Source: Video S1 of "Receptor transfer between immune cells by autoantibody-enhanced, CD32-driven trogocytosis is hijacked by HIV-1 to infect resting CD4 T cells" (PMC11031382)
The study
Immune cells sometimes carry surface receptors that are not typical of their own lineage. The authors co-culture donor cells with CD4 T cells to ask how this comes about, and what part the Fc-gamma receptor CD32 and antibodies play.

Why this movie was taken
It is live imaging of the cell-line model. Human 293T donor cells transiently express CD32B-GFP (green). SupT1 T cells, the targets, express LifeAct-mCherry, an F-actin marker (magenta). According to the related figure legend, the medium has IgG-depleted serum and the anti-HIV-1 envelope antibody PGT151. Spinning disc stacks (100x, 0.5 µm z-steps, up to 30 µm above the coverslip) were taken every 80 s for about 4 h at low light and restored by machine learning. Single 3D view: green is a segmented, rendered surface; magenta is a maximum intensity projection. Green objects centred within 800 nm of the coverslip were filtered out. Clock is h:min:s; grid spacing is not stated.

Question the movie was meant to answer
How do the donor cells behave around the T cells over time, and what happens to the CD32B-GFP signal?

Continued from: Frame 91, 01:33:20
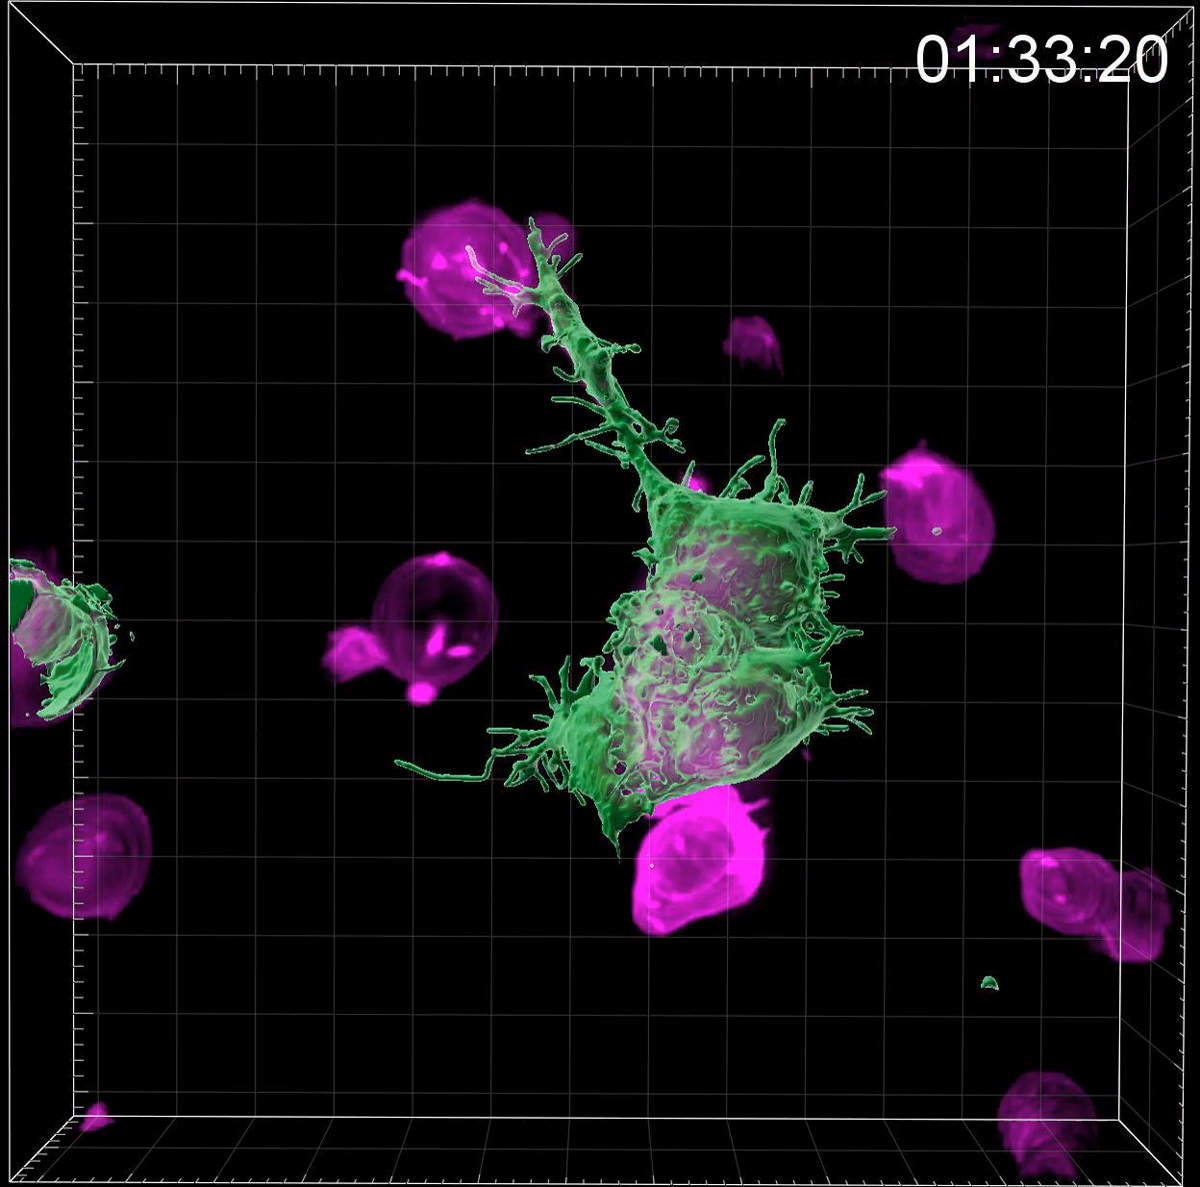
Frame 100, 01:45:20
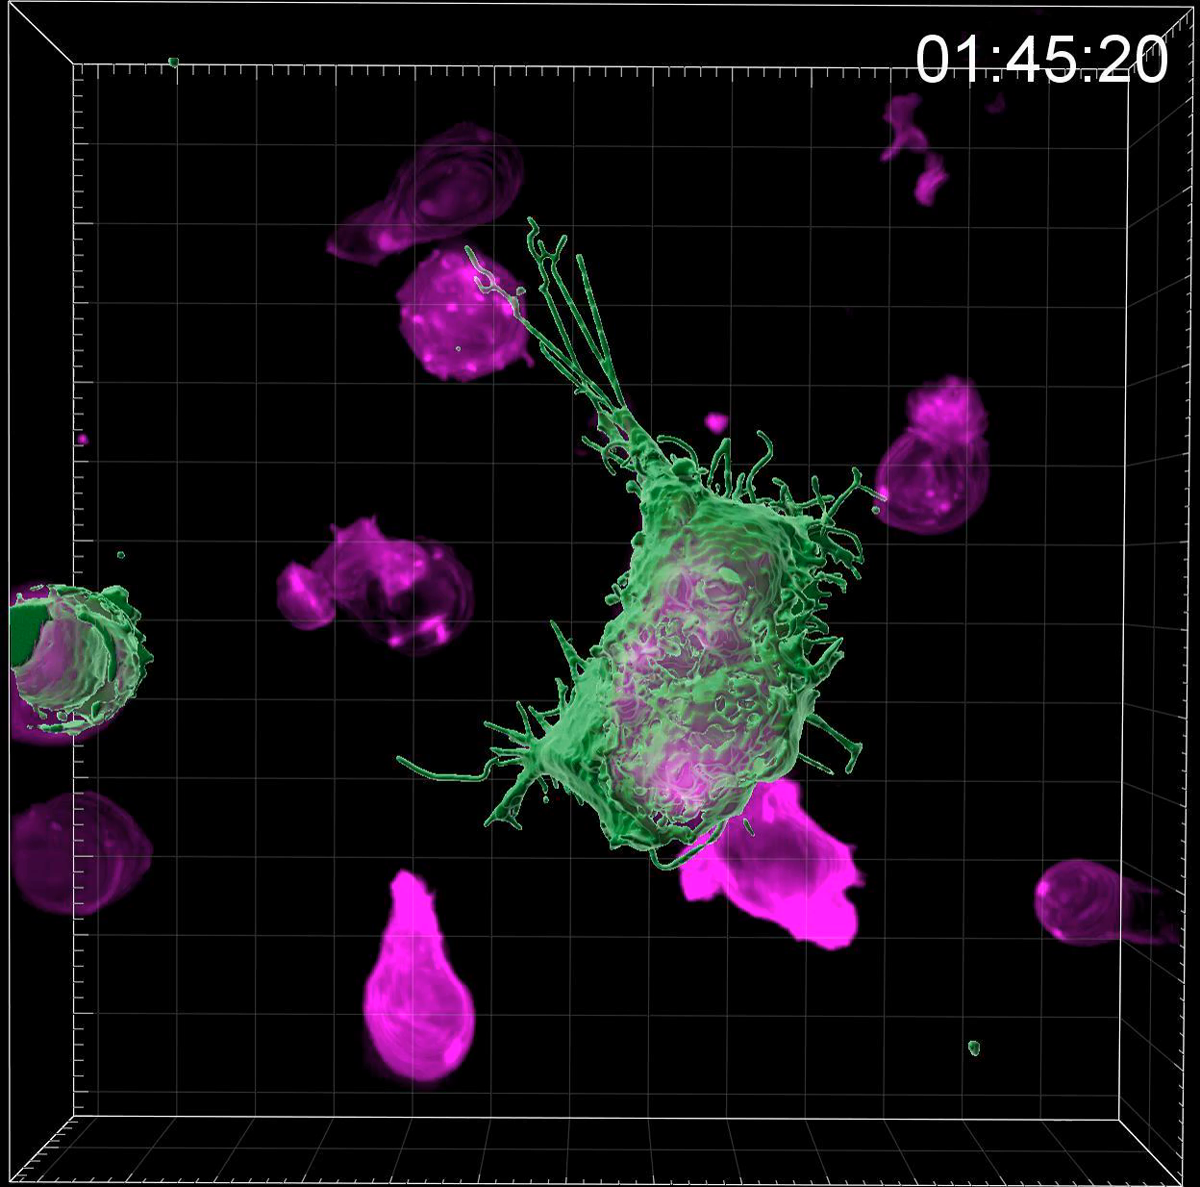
The donor pulls back its arm. The arm stays thick until 1:42:40, then within one 80 s interval its cytoplasm has withdrawn most of the way to the body, leaving straight CD32B-positive threads, probably retraction fibres under tension. Their tips keep their positions while the first T cell slides past beneath or beside them, so at least some are probably anchored to the coverslip; I earlier leaned too heavily on adhesion to that T cell. From 1:44 a receptor speck overlies this T cell on the side away from the threads. Fibre breakage during the collapse could have supplied it, but no break is seen.

The migrating T cell extends an F-actin-rich lobe at 1:36 to 1:37, draws it in, then spreads along the donor's edge, where a filopodium curls by 1:41. A speck overlies it at 1:40 to 1:41, facing the donor. The T cell on the opposite flank backs away but still meets one filopodial tip; the speck it brought in at 1:25 is now on the side facing the donor. A newly arrived T cell bears no evident receptor.

The donor's two mounds merge into one outline, further weakening the division reading.

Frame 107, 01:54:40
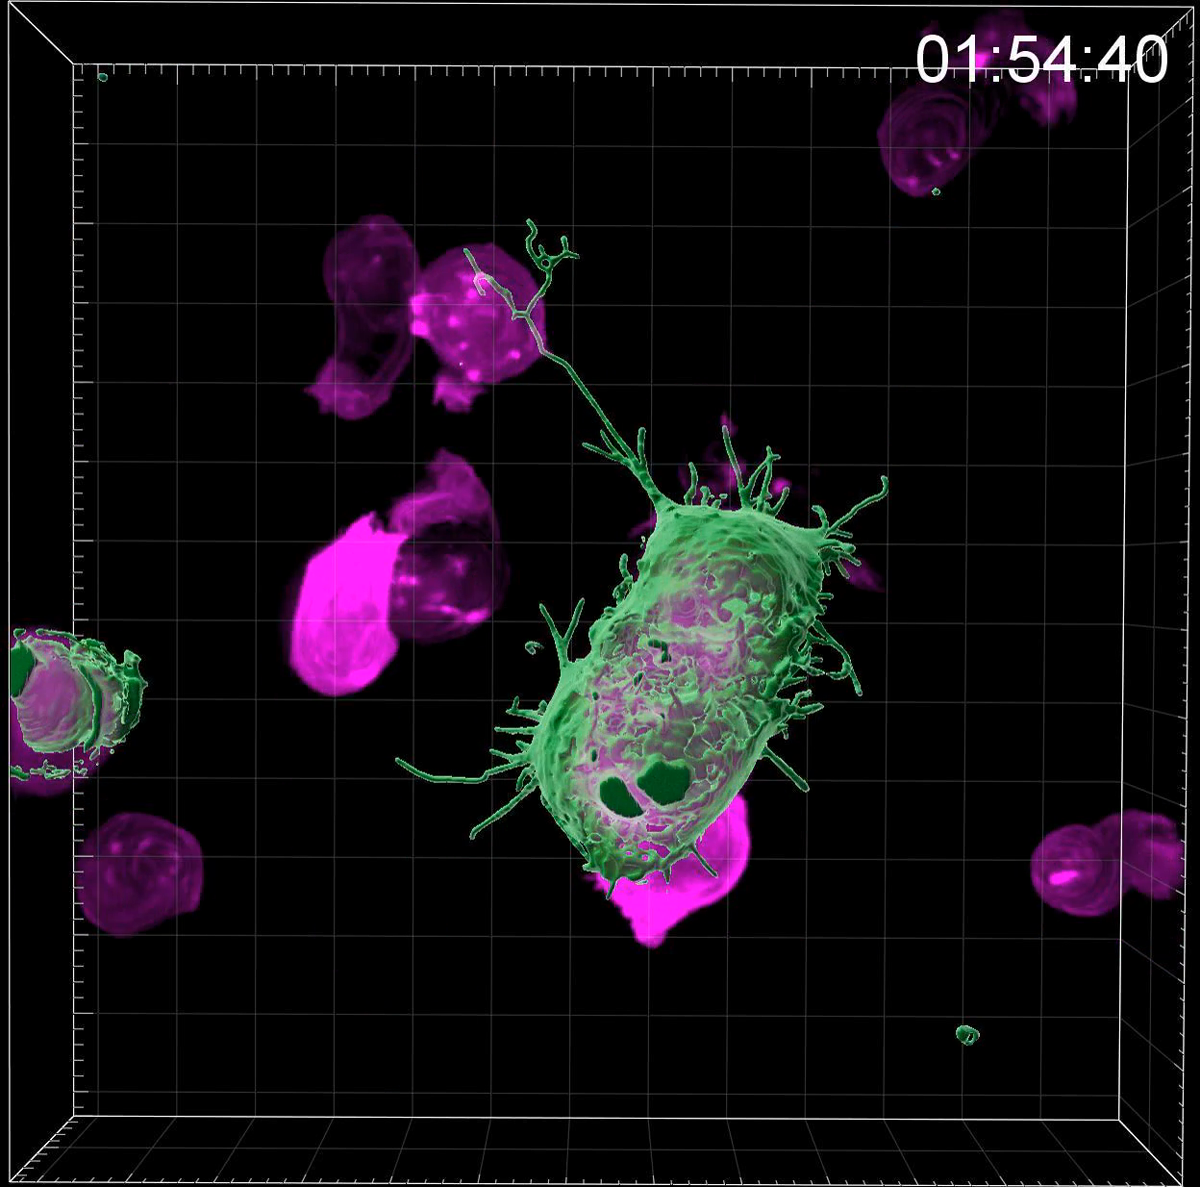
A T cell leaves the donor carrying CD32B-GFP. The cell on the opposite flank, which had been touching a filopodial tip, crawls several cell lengths away with its actin-rich front leading, and from about 1:48 a receptor speck keeps pace at its trailing edge. A speck has been on this cell in almost every frame since 1:25, so the filopodial tip it left at 1:45 was probably not the source. Moving together through crawling, rounding and turning makes stable attachment or uptake likely.

The donor's parallel threads join between 1:48 and 1:49 into one stalk with branched tips, which hold their positions. Anchored membrane tubes under tension probably zip together this way. The first T cell, sliding beneath the tips, keeps a speck at its far lower edge until 1:54. The donor's pointed side corner rounds up abruptly after 1:53, while the longest filopodium's tip stays put, also suggesting anchorage.

The migrating T cell stretches away until 1:49, keeping a thin foot at the donor's edge, then returns and tucks against or under its rear. Openings there are consistent with lifting. Another T cell presses against a neighbouring T cell without evident receptor.

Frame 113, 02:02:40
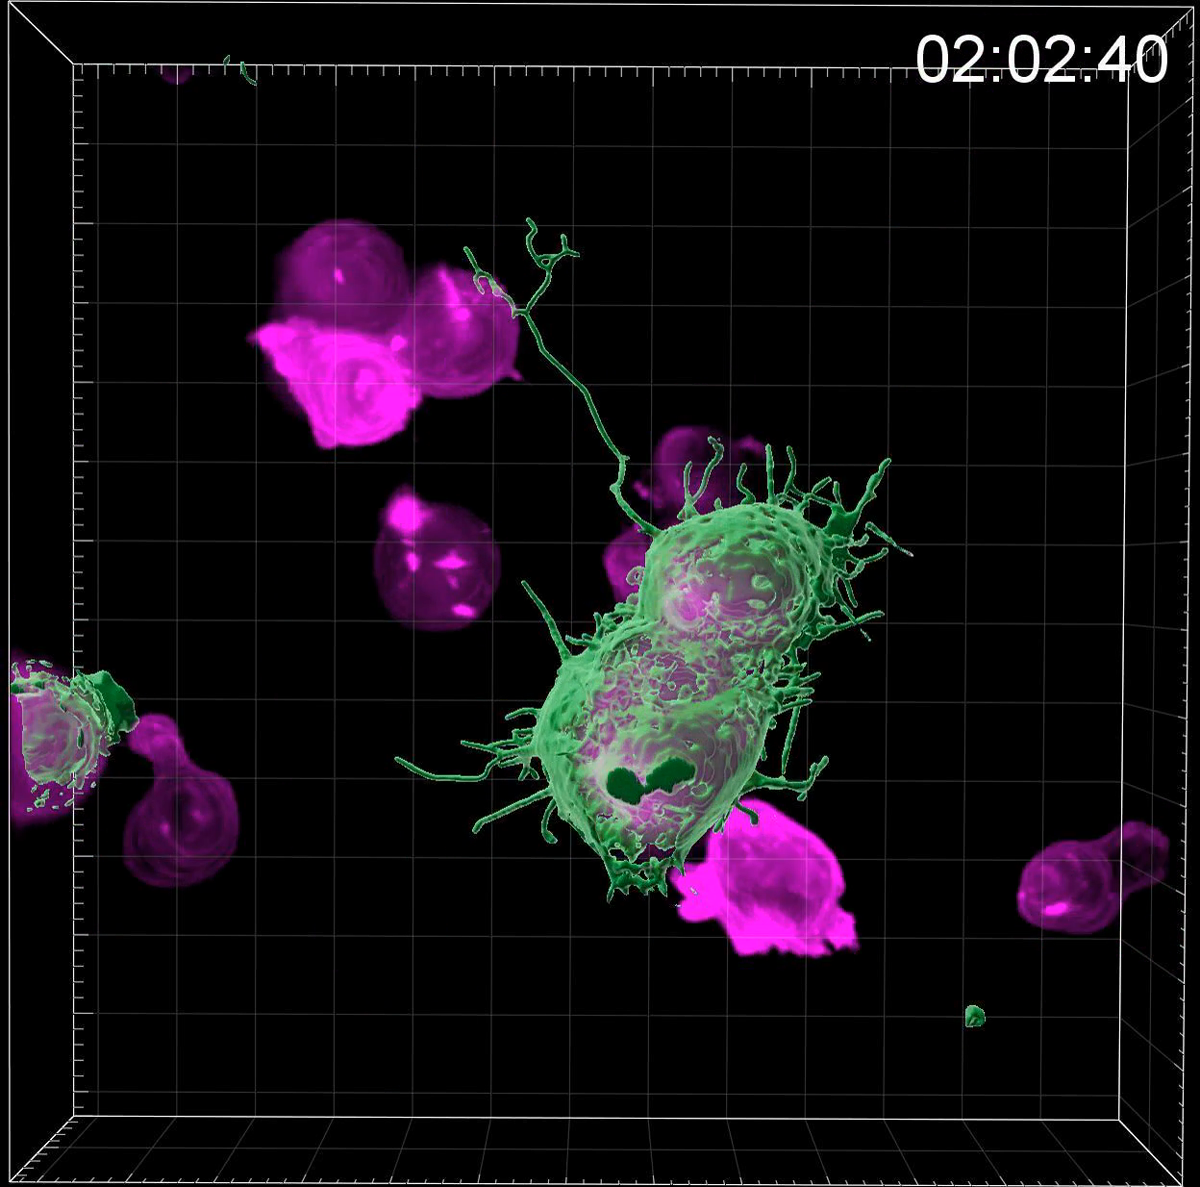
The donor cell's long stalk seems to be losing tension. From about 2:00 it bends and kinks, while its branched tips hold position even as the first T cell shifts beneath or beside them, which further supports coverslip anchorage. The speck that this T cell carried until 1:54 is no longer resolved, so it has been hidden, internalised or lost. The cell body withdraws from the stalk's broad base, leaving a thin thread. Its front rounds up and the waist deepens again, so division or two overlapping donors cannot be excluded; cortical contraction would also fit.

The migrating T cell pulls out from under the donor's rear after 1:58, spreading a ragged F-actin-rich front. A tiny possible receptor speck overlies the side facing the donor at the end.

The T cell carrying receptor away still has its speck at the trailing edge at 1:57, as it leaves view. Another T cell crawls over its neighbour to join the first T cell's cluster without evident receptor, so T cell–T cell contact gives no visible relay here. Near a second CD32B-positive donor, a T cell extends a necked lobe toward that donor's edge, suggesting new contact.

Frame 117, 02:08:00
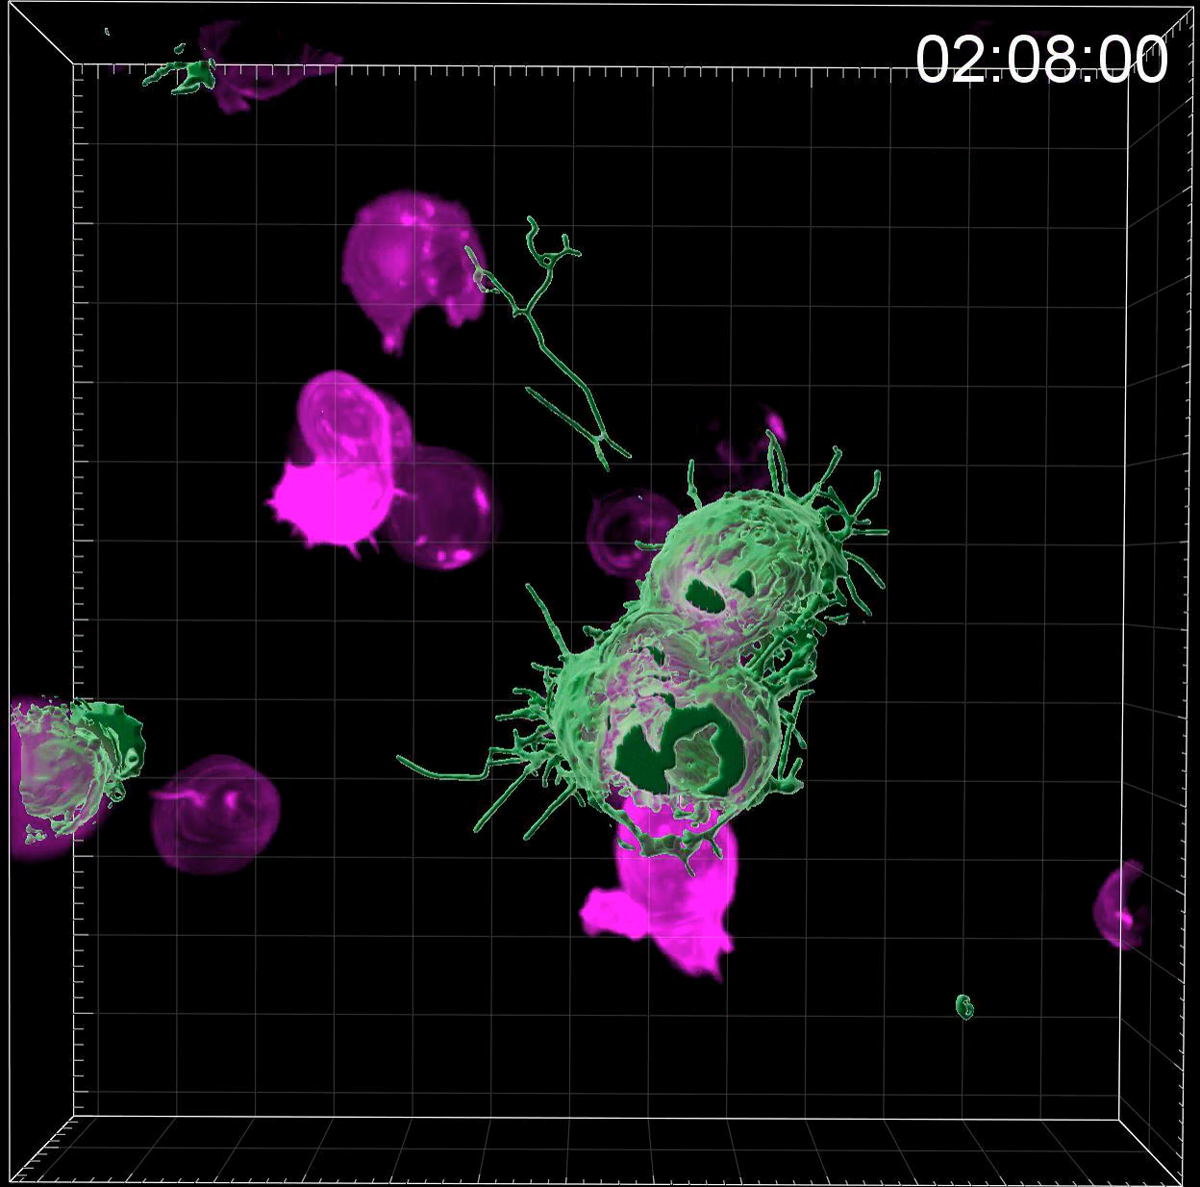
The donor cell loses its visible link to the long stalk. By 2:04 the CD32B-positive stalk ends short of the donor's front, with only tiny fragments in the gap, and by 2:08 a clear gap separates them, with the branched tips unmoved. The stalk does not recoil, so it had probably lost tension or was anchored along its length. This could be receptor-bearing membrane shed without a T cell pulling, but the fragments suggest that a link too thin to render may remain. The filter should remove separate objects centred near the coverslip, so parts of the stalk probably sit higher than my anchorage reading implied.

The migrating T cell reverses after 2:04 and tucks against or under the donor's rear, where lacy CD32B-positive membrane overlies it. The donor's rear opening widens before this, and its front opens later, so cell rounding explains the clipping better than lifting by the T cell alone.

Near the second donor, the T cell retracts its lobe and rounds without evident receptor. Another, probably from the cluster, meets CD32B-positive processes at the field's edge.

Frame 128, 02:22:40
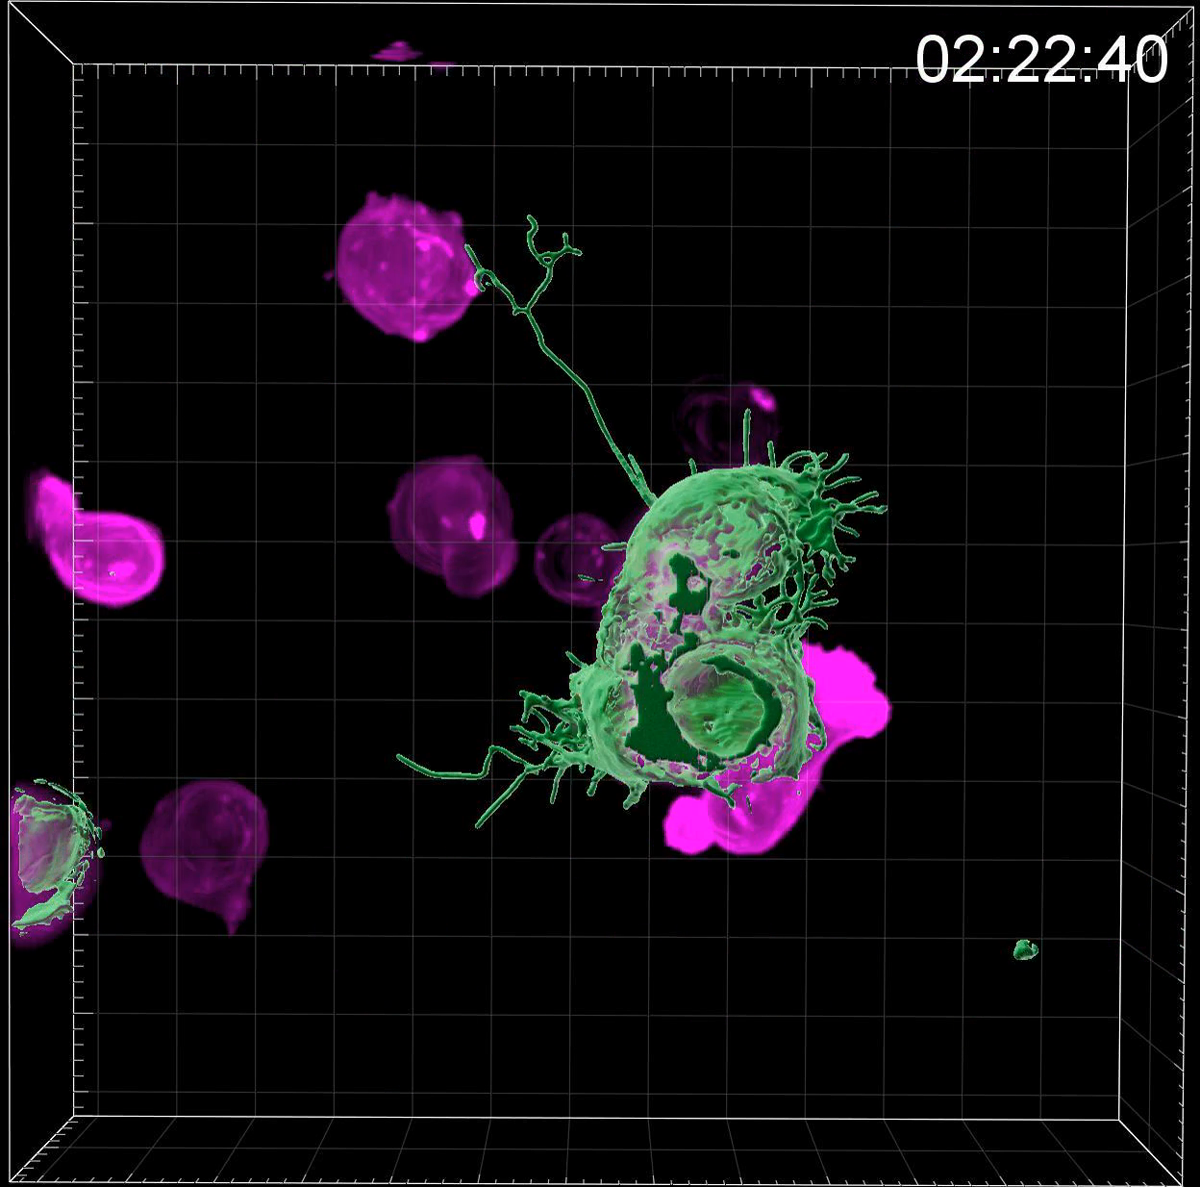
The donor cell probably never fully shed its long stalk. At 2:10 a row of tiny CD32B-positive fragments spans the gap, by 2:13 the gap has closed, and by 2:22 a thread runs unbroken to the same branched tips. A link too thin to render may have persisted, or the donor may have touched its old track again. The first T cell has an F-actin-rich spot beside one tip, suggesting contact, though overlap could explain it.

The migrating T cell stretches away from the donor until about 2:17, keeping one end at its rear, then shortens. By 2:22 it has bent around the opposite flank with F-actin-rich lobes at both ends. Adhesion probably keeps returning it to the donor, but no clear new receptor patch appears on it.

A strongly F-actin-positive T cell leaves its cluster, rounds up by 2:17, then polarises again. A small receptor speck overlies it at 2:14 and again at 2:21 to 2:22, and is not resolved between. It may be carried receptor, but its source is unseen and projection cannot prove attachment.

